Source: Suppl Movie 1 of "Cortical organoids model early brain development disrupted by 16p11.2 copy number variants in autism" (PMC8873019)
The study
The authors reprogram skin fibroblasts from people with a 16p11.2 deletion or duplication, and from unrelated controls without the variant, into iPSCs, grow these into cortical organoids, and compare the genotypes using transcriptomics, proteomics and cell assays.

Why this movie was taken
It is the live-imaging part of a cell migration assay. Intact organoids (about 1 month old in the matching fixed-sample assay; age not stated for the movie) were seeded on Matrigel-coated glass-bottom dishes. Imaging began after 24 h, with one picture every 15 min on a Leica SP8 microscope. Three panels are shown side by side: CTRL (control, left), DEL (deletion, middle), DUP (duplication, right). Images are greyscale, apparently transmitted light; no fluorescent marker is mentioned for the movie. Drug treatment is not indicated. The total duration and scale are not stated, and the small print in the panel corners is not legible. The file has many repeated frames.

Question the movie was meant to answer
What happens around the attached organoids over time, and does cell movement away from them differ or not between the three genotypes?

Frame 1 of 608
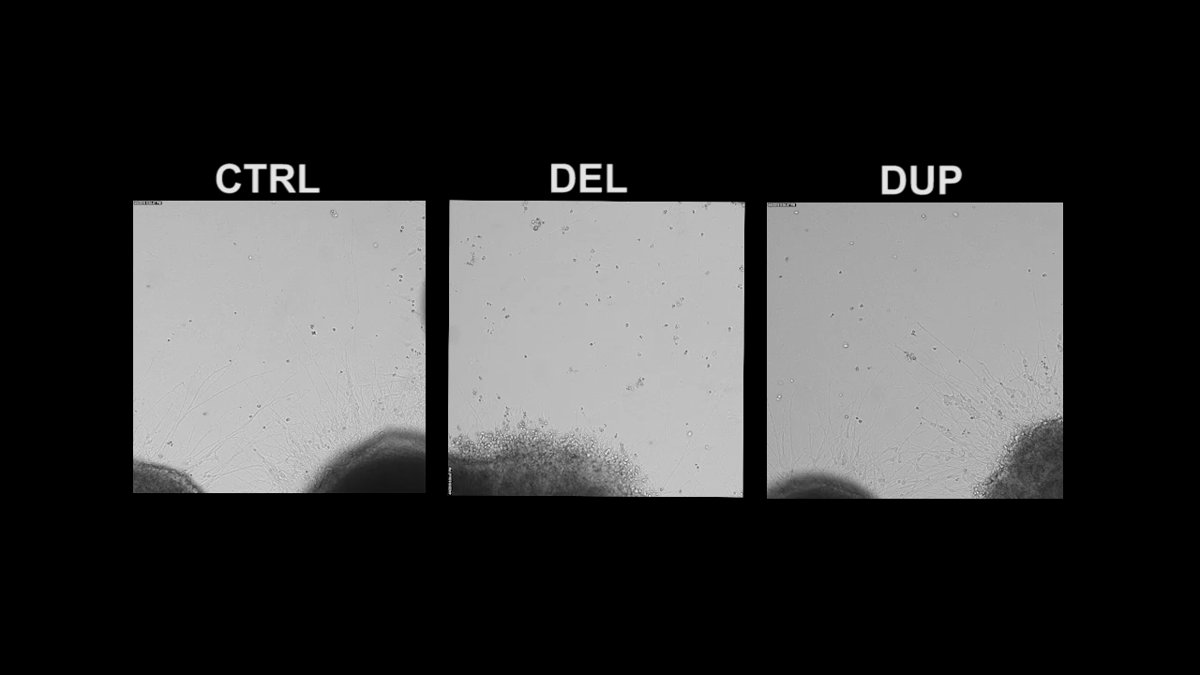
Cortical organoids are attaching to Matrigel and have already sent processes onto it, densely in control and duplication and sparsely in the deletion field. At about one month such organoids usually hold radial glia-like progenitors around rosettes, with newborn neurons outside them. Laminin in Matrigel engages integrins, so growth cones can pull neurites and glial fibres outward; neurons then typically follow by extending a leading process and drawing the nucleus forward, which needs coordinated actin, microtubules and myosin. The 16p11.2 interval includes KCTD13, linked to RhoA (PMC7805198), and TAOK2; mice carrying the deletion show slowed cortical neuron migration that TAOK2 improves (PMC9734055). The movie tests whether gene dosage changes cell exit.

Roughly 24 h after seeding, the control organoids carry a dense radial halo of thin, fairly straight processes, some reaching far into open matrix and crossing those from the neighbouring organoid. Duplication organoids also project long processes, and a clump of small bodies lies among those around one of them, possibly cells already moving out. The deletion organoid has a loose, granular rim of rounded cells with a fringe of short fine processes and only a few longer ones beside it, some perhaps from organoids out of view; poor attachment, shedding, cell death or delayed outgrowth could each explain this. Scattered rounded bodies are probably detached cells or debris. Without markers, neurites and glial fibres look alike, and these unequal starting points come from one field per genotype.

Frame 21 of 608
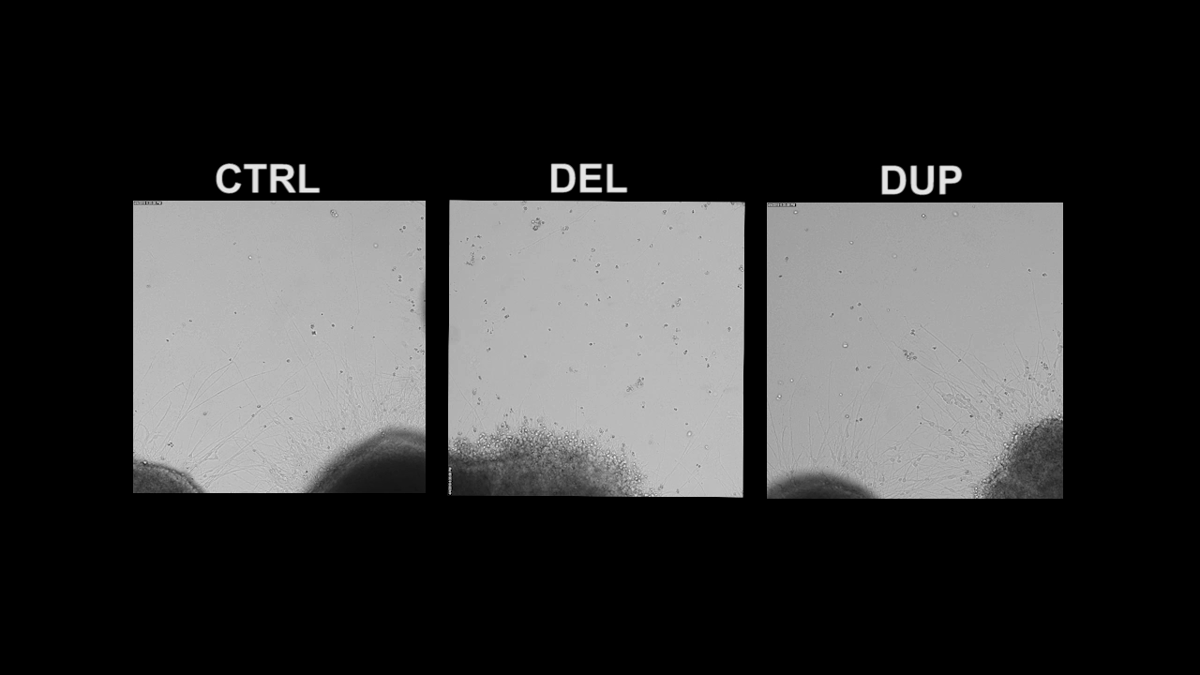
All three fields are in a phase dominated by process outgrowth, with little clear movement of cell bodies. Between the two control organoids, thin processes lengthen and shift in open matrix while nearby scattered bodies barely move, so this is growth and not field drift. One fine process beyond the duplication halo, which had ended at a small fixed body, now reaches about two body widths past it. Probably, actin-driven growth cones grip laminin and microtubules fill in behind them, laying down tracks that cells could later follow; the heavier compression of the first picture hides some of the faintest fibres.

The deletion organoid keeps its granular rim of rounded cells, and a few fine processes rise from it; the clearest one lengthens by about a cell width or two. Bodies farther out mostly stay put, which fits loose cells or debris better than active migrants. This organoid is therefore sparse in outgrowth but able to grow, which weakens complete failure of attachment or viability. Each picture is held for about ten frames, so at one picture per 15 min this step covers about half an hour, if none was left out.

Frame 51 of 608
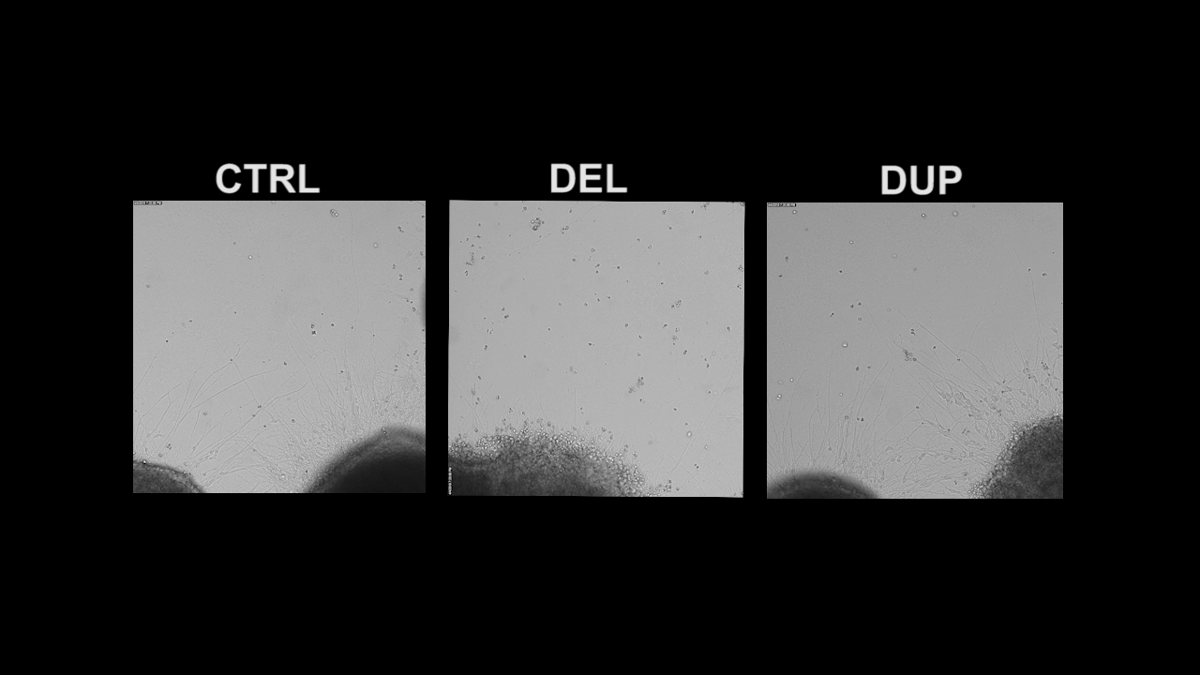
Individual processes at the duplication organoid's outgrowth front are advancing separately, as expected if each has its own growth cone. One fine process, which had just passed a small stationary body, now reaches about twice as far beyond it as a thin, slightly bent tip. A neighbouring side process lengthens and curves, while a long straight one stays almost the same length. This mix of advance and pause probably reflects local turnover of actin and adhesions at each tip. The small bodies beside these processes hold their places, so the tips are growing across the matrix without drift of the field.

Cell bodies still lag. Elongated cells near this organoid change shape slightly but do not clearly travel, and a nearby clump only rearranges. The control halo is modestly extended and better defined, with little obvious cell exit. The deletion organoid keeps its rounded rim, but it too is growing: a fine process above the rim lengthens by roughly two cell widths, and others fan out at its side. Its outgrowth remains far sparser than in the other two fields, and nothing yet shows whether delay, adhesion or cell health limits it.

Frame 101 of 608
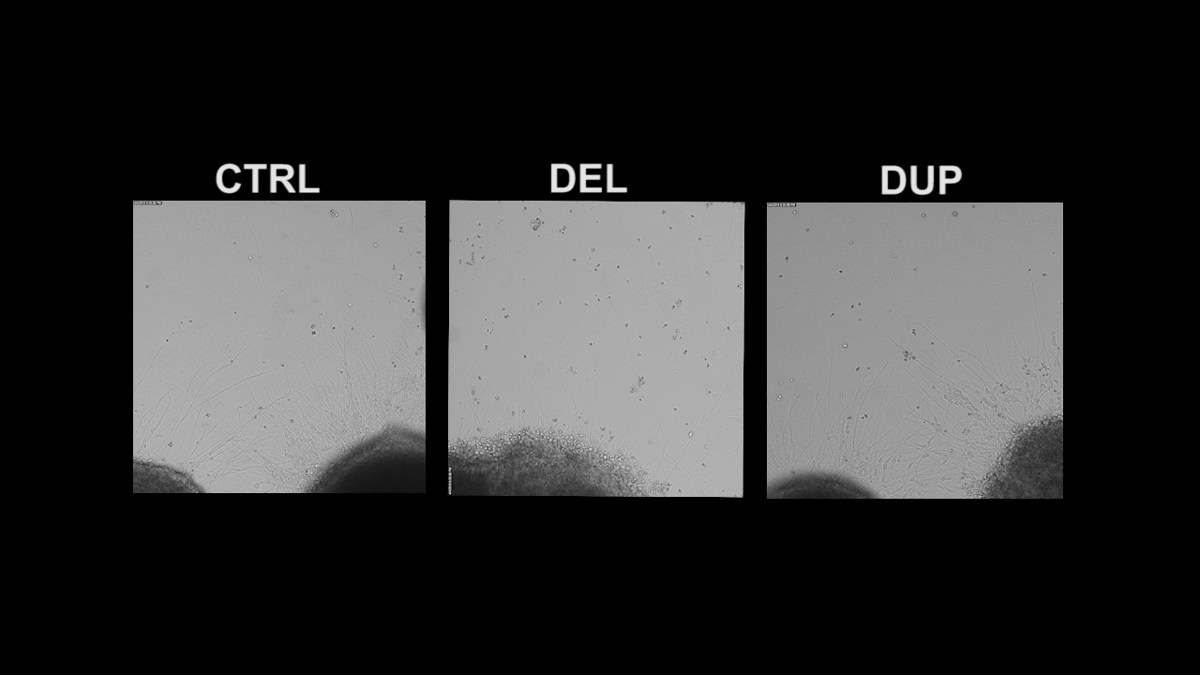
A control cell now appears to make a first abrupt step along the fibres laid down earlier. A spindle-shaped body on an upright bundle above the larger control organoid stretches toward its outer end, then reappears there about three body widths farther on, within about two pictures, while a round body beside the bundle stays fixed. Such a jump fits saltatory migration, in which a neuron extends its leading process and then pulls the cell body after it (PMC7490296), although crowding makes its identity uncertain and it could be a neuron or a glia-like progenitor.

The clump of pale bodies beside the duplication organoid draws closer together and gains no ground at its outer edge, but a small round body appears just ahead of it on a curved fibre, possibly a cell that has left it. Fine processes at this front keep lengthening and bending, whereas the longest straight ones change little. Control fibres become more distinct in open matrix. The deletion organoid keeps its rounded, granular rim; its thin processes continue to lengthen above and beside it, but no cell bodies follow them.

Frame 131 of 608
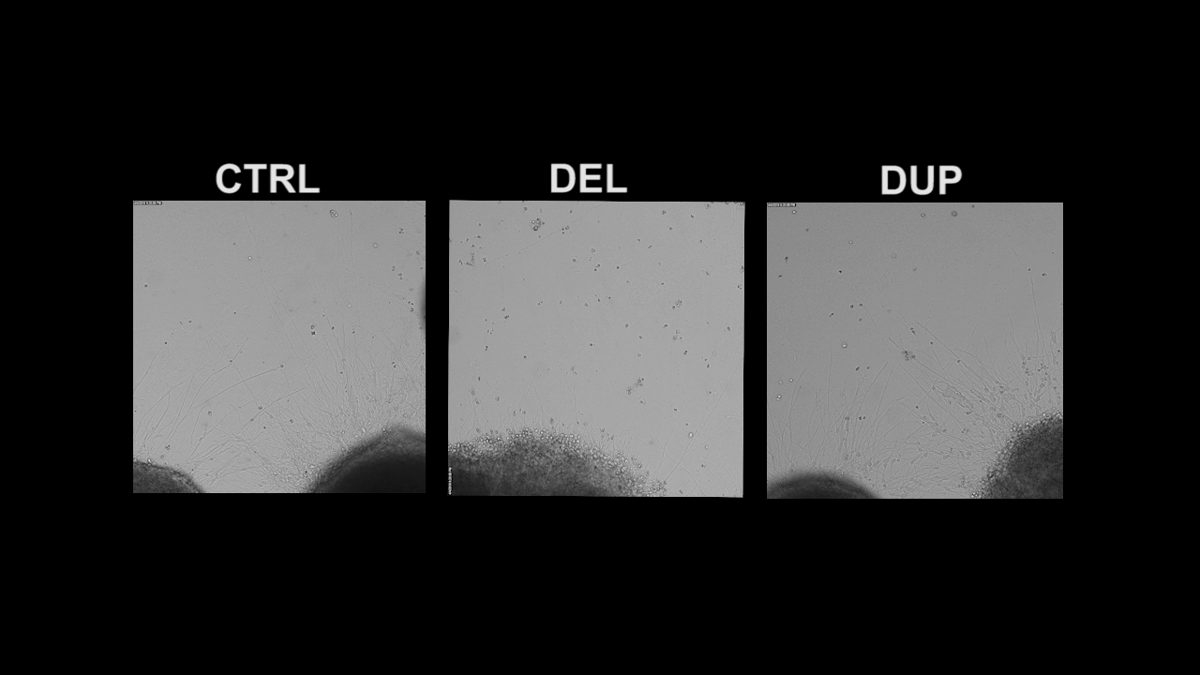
Control organoids are still mainly building their fibre network: new or lengthened processes fill the outer halo, while most cell bodies lag behind. Beside the larger control organoid, fine processes now reach past small stationary bodies, and oblique fibres increasingly cross the radial ones near the neighbouring organoid at the edge of the field. Because those bodies hold their places, this is growth across the matrix, although small focus changes may help reveal the faintest fibres. Such crossings probably let growth cones switch between laminin and the surfaces of other fibres, where adhesion molecules could favour bundling. The cell that had jumped along its bundle now creeps outward by only about one body width, as expected of movement in bursts and pauses.

Duplication cells stay clumped or strung along their fibres without a clear wave of exit. The deletion organoid keeps its rounded rim but extends its reach: one nearly upright process now runs several cell widths farther into open matrix, and finer ones cross nearby. Its network is thin, and its cells have not moved out along it.

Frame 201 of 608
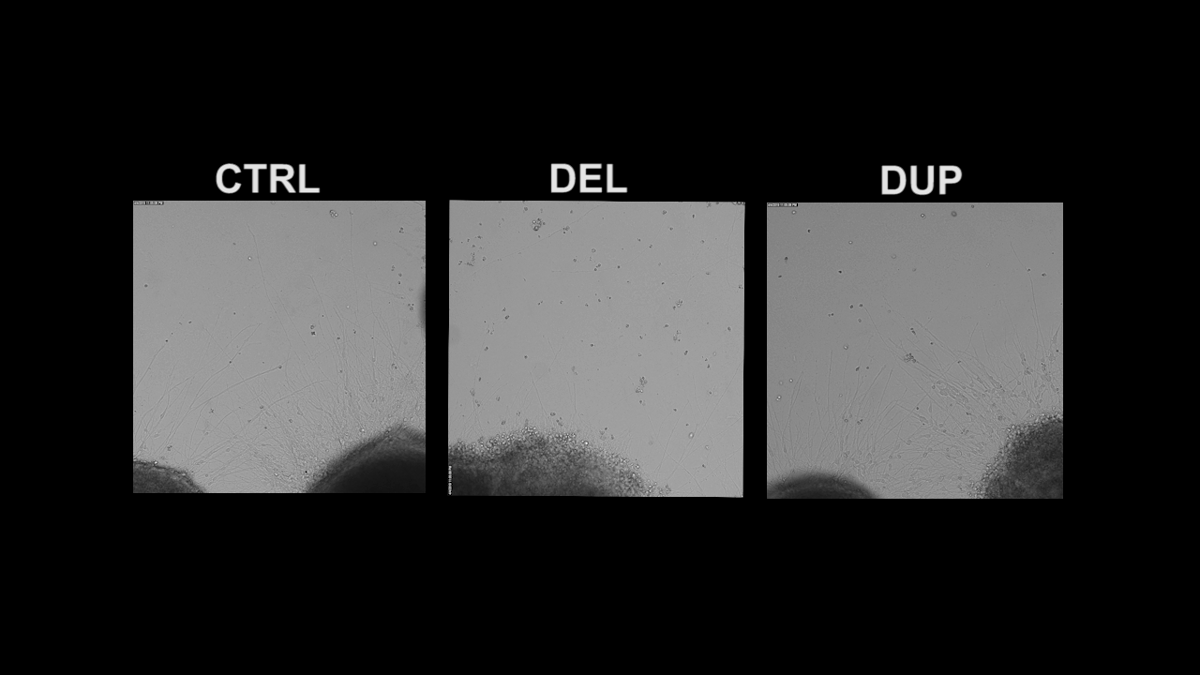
Individual control cells are now travelling outward along fibres. Above the larger control organoid, one spindle-shaped body moves four to five of its own widths along an upright fibre and a second creeps ahead on a neighbouring bundle, while round bodies beside them stay fixed. Each keeps a fibre running ahead of it, so these probably are cells pulled along a leading process and guided by neighbouring fibres; the outer halo as a whole still holds few cells.

The duplication clump remains compact, its outer edge advancing only about a cell width, but several bodies between it and the organoid line up along straighter fibres and small spindle cells stand free beside it. Bundling could realign some of these without true migration.

The deletion organoid's processes lengthen, cross and fork above its rim, and those at its side climb past fixed bodies. A curved fibre also crosses the far matrix and could come from an organoid outside the field. Most scattered bodies only jiggle around fixed positions, as expected of loose or inactive cells. The matrix evidently permits growth, yet the rounded rim shows little cell exit.

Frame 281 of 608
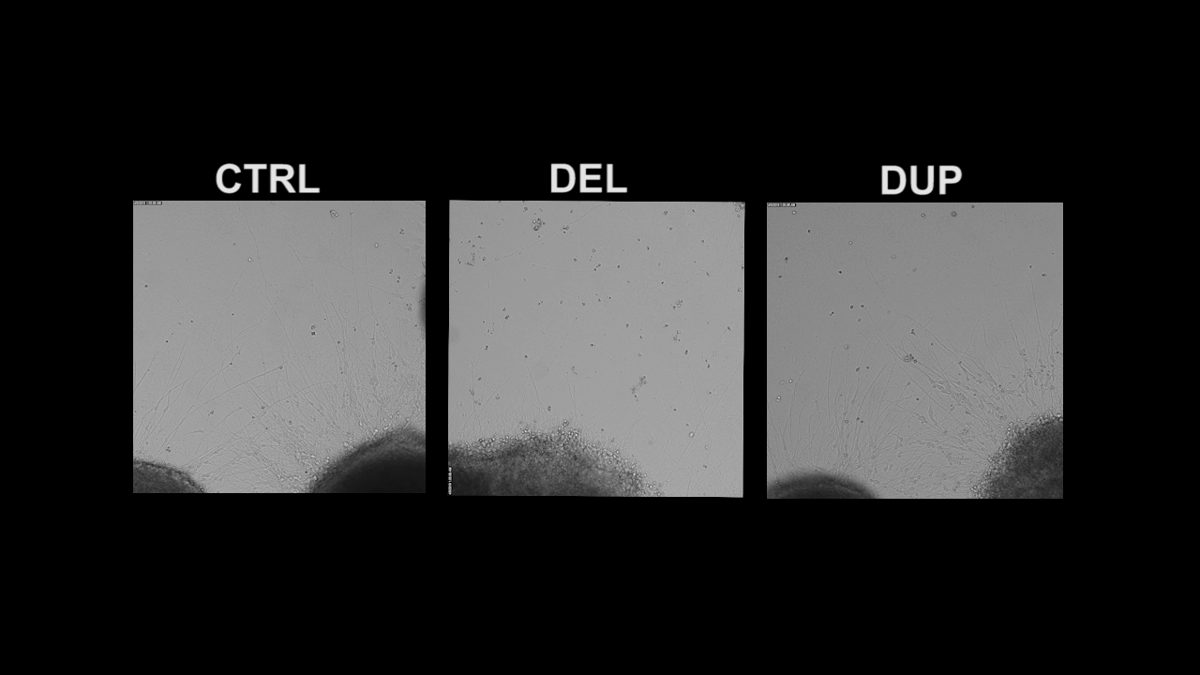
Duplication cells begin a distinct outward move. The compact clump beside the larger organoid is drawn out into a spindle-shaped chain along a fibre bundle, and its front gains about three cell widths, while dark bodies around it stay in place. A single body has also separated from the clump. Cells in such chains probably use one another and the shared fibres as a track, though tension in the bundle could stretch the group passively.

Control cells go on travelling: the body followed earlier advances about four widths farther up its fibre, another moves along the bundle nearest the edge of the field, and more bodies enter the middle halo. Fibres lengthen and become denser ahead of them.

The deletion organoid strengthens its existing processes. One becomes thicker and straighter and now runs taut to a small fixed dark body, two nearby stand almost upright, and a looser group crosses obliquely, probably as thin neurites or glial fibres bundle. Cell exit has not followed: a body near the base of the taut fibre shifts back and forth with no net advance, and rim cells only regroup into small peaks.

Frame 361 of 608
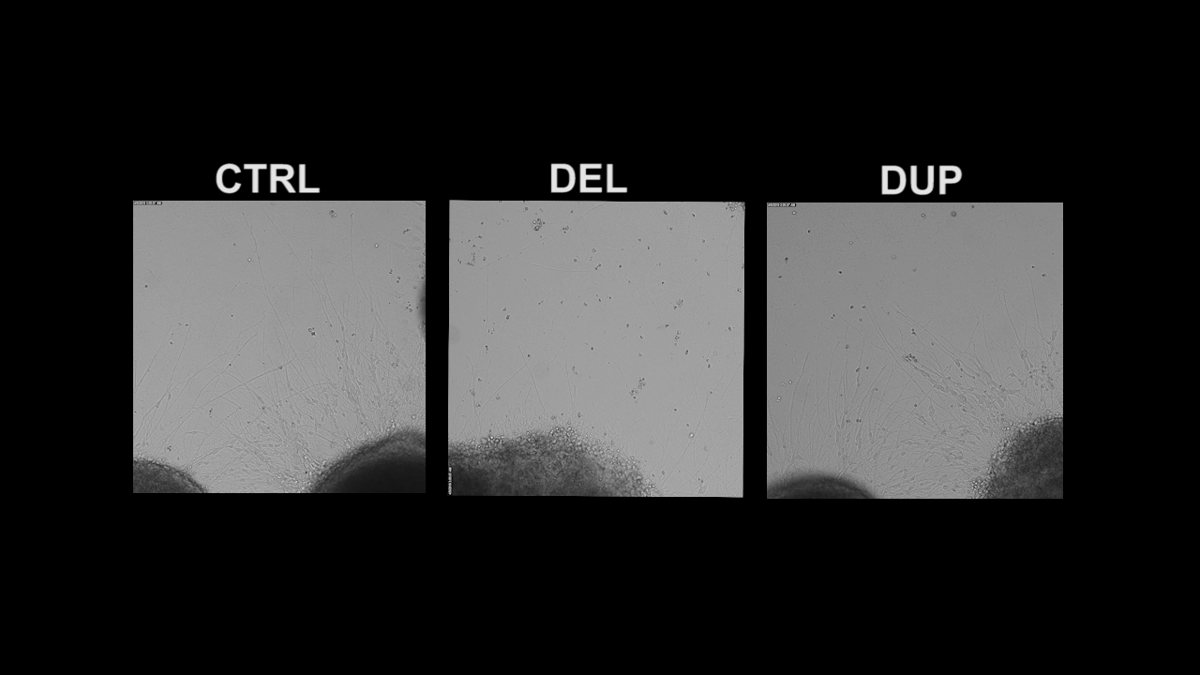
Control migration is building from a few leading cells into a crowd. Above the larger control organoid, spindle-shaped bodies nearly double in the middle halo and become more numerous farther out, lined up with fibres that grow thicker and straighter, while nearby free bodies hold position. Probably cells are gliding along bundled neurites or glial fibres, with adhesion to the fibre giving traction and the elongated shape reflecting a leading process and a trailing body; sharper focus could add slightly to the count.

Duplication cells advance too. The chain beside the larger organoid lengthens by about four cell widths until its front reaches a dark cluster on the same bundle, and separate bodies move out along a second strand above it. Above the smaller organoid, bodies start to climb the upright fibres.

The deletion organoid adds fibre without adding migrants. Its taut process grows past the dark body where it had ended, an oblique one reaches that body from the side, and a long fine process arches in from beyond. Rim peaks form and subside without cells leaving, so having fibres has not been enough to bring visible cell exit here.

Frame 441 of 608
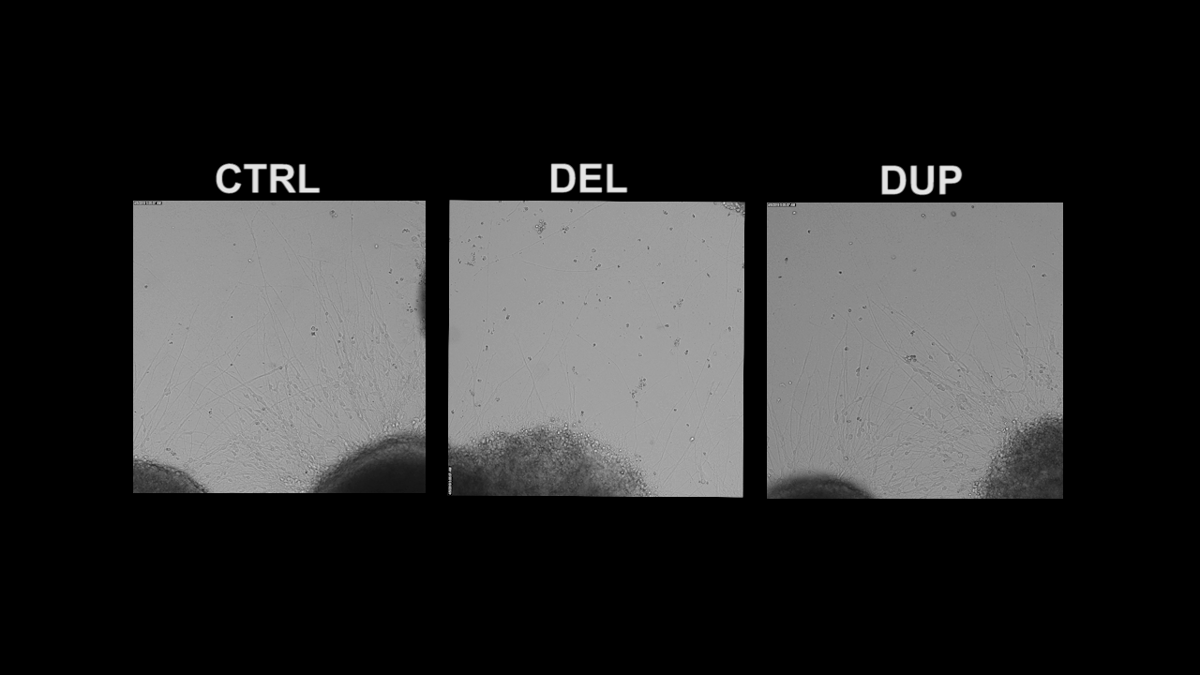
Control cells are spreading farther out along their fibre network. Bodies in the outer halo about double while those nearer the organoid stay equally numerous, so cells are moving through and being replaced from behind, and the leading cell on the bundle nearest the edge of the field keeps advancing. Bright rounded cells also build up at the larger organoid's edge, possibly a pool about to leave, though some may be shed cells.

Duplication cells move outward as well. On the upper strand the leading bodies gain about two cell widths, one body crosses open matrix toward the dark cluster, and the front of the chain squeezes alongside that cluster. New bodies also appear along fibres at the far side of the larger organoid. Fibres ahead of them lengthen, giving the cells tracks into open matrix.

The deletion organoid is still extending processes: an oblique fibre lengthens past a fixed dark body, a steep one crosses it and runs on, and short fine processes thicken the rim's fringe. Bodies near the fibre bases barely advance. At the lower edge of this field, away from the rim, a broad cell begins to push a process into view; its source is hidden.

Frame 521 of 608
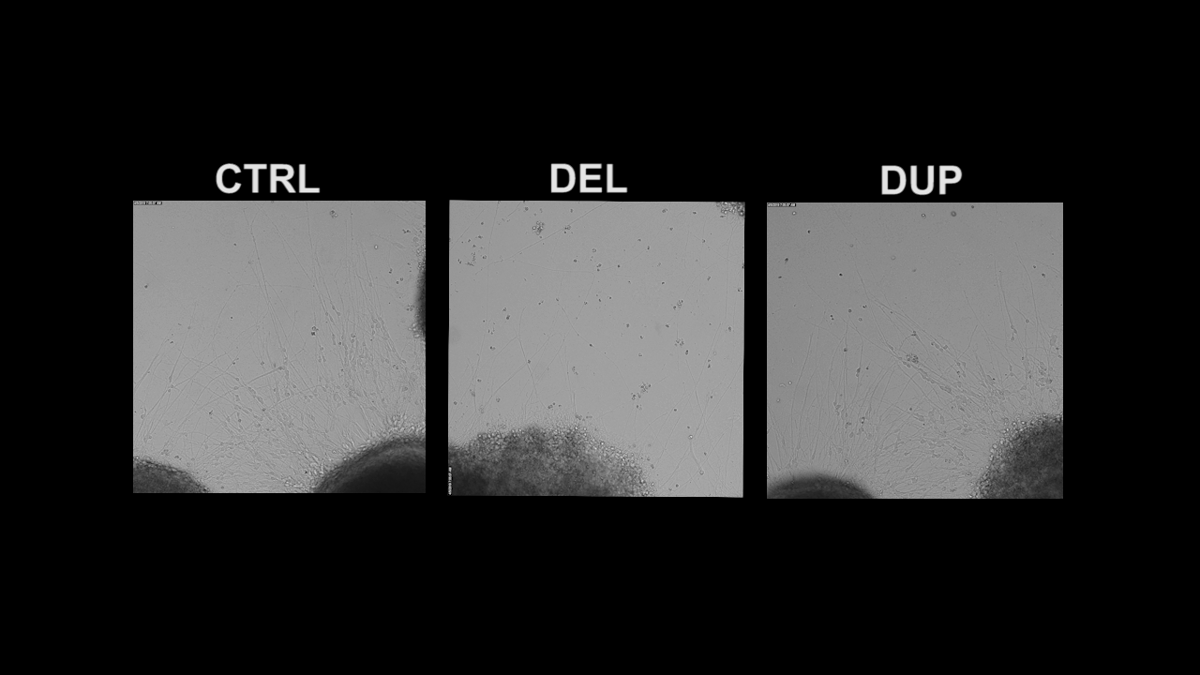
A large spindle-shaped cell is moving into the deletion field, the first clear cell advance there. From the lower edge it extends a broad process to a bright rounded body that has stayed in place throughout, then draws its own body into view behind it. Its origin lies outside the field and it is far bigger than the small bodies on control fibres, so it may be a glial or mesenchyme-like cell and does not show exit from the visible rim. That rim stays rounded. Above it, the tip of the steep fibre meets another process and bends into a sharp angle, suggesting contact and tension in a maturing, still sparse network.

Control cells keep filling the outer halo and consolidate into chains, while the leading ones gain only a body width or two. Neighbouring fibres merge into fewer, thicker strands, and a clearer zone opens between the organoid and the migrated cells, as expected if cells leave faster than they are replaced. Bright rounded cells heap up at this edge and emerge from the neighbouring organoid.

The duplication chain passes the dark cluster: its leading cell goes about four widths farther along the bundle. Bodies above the smaller organoid sit in upright rows.

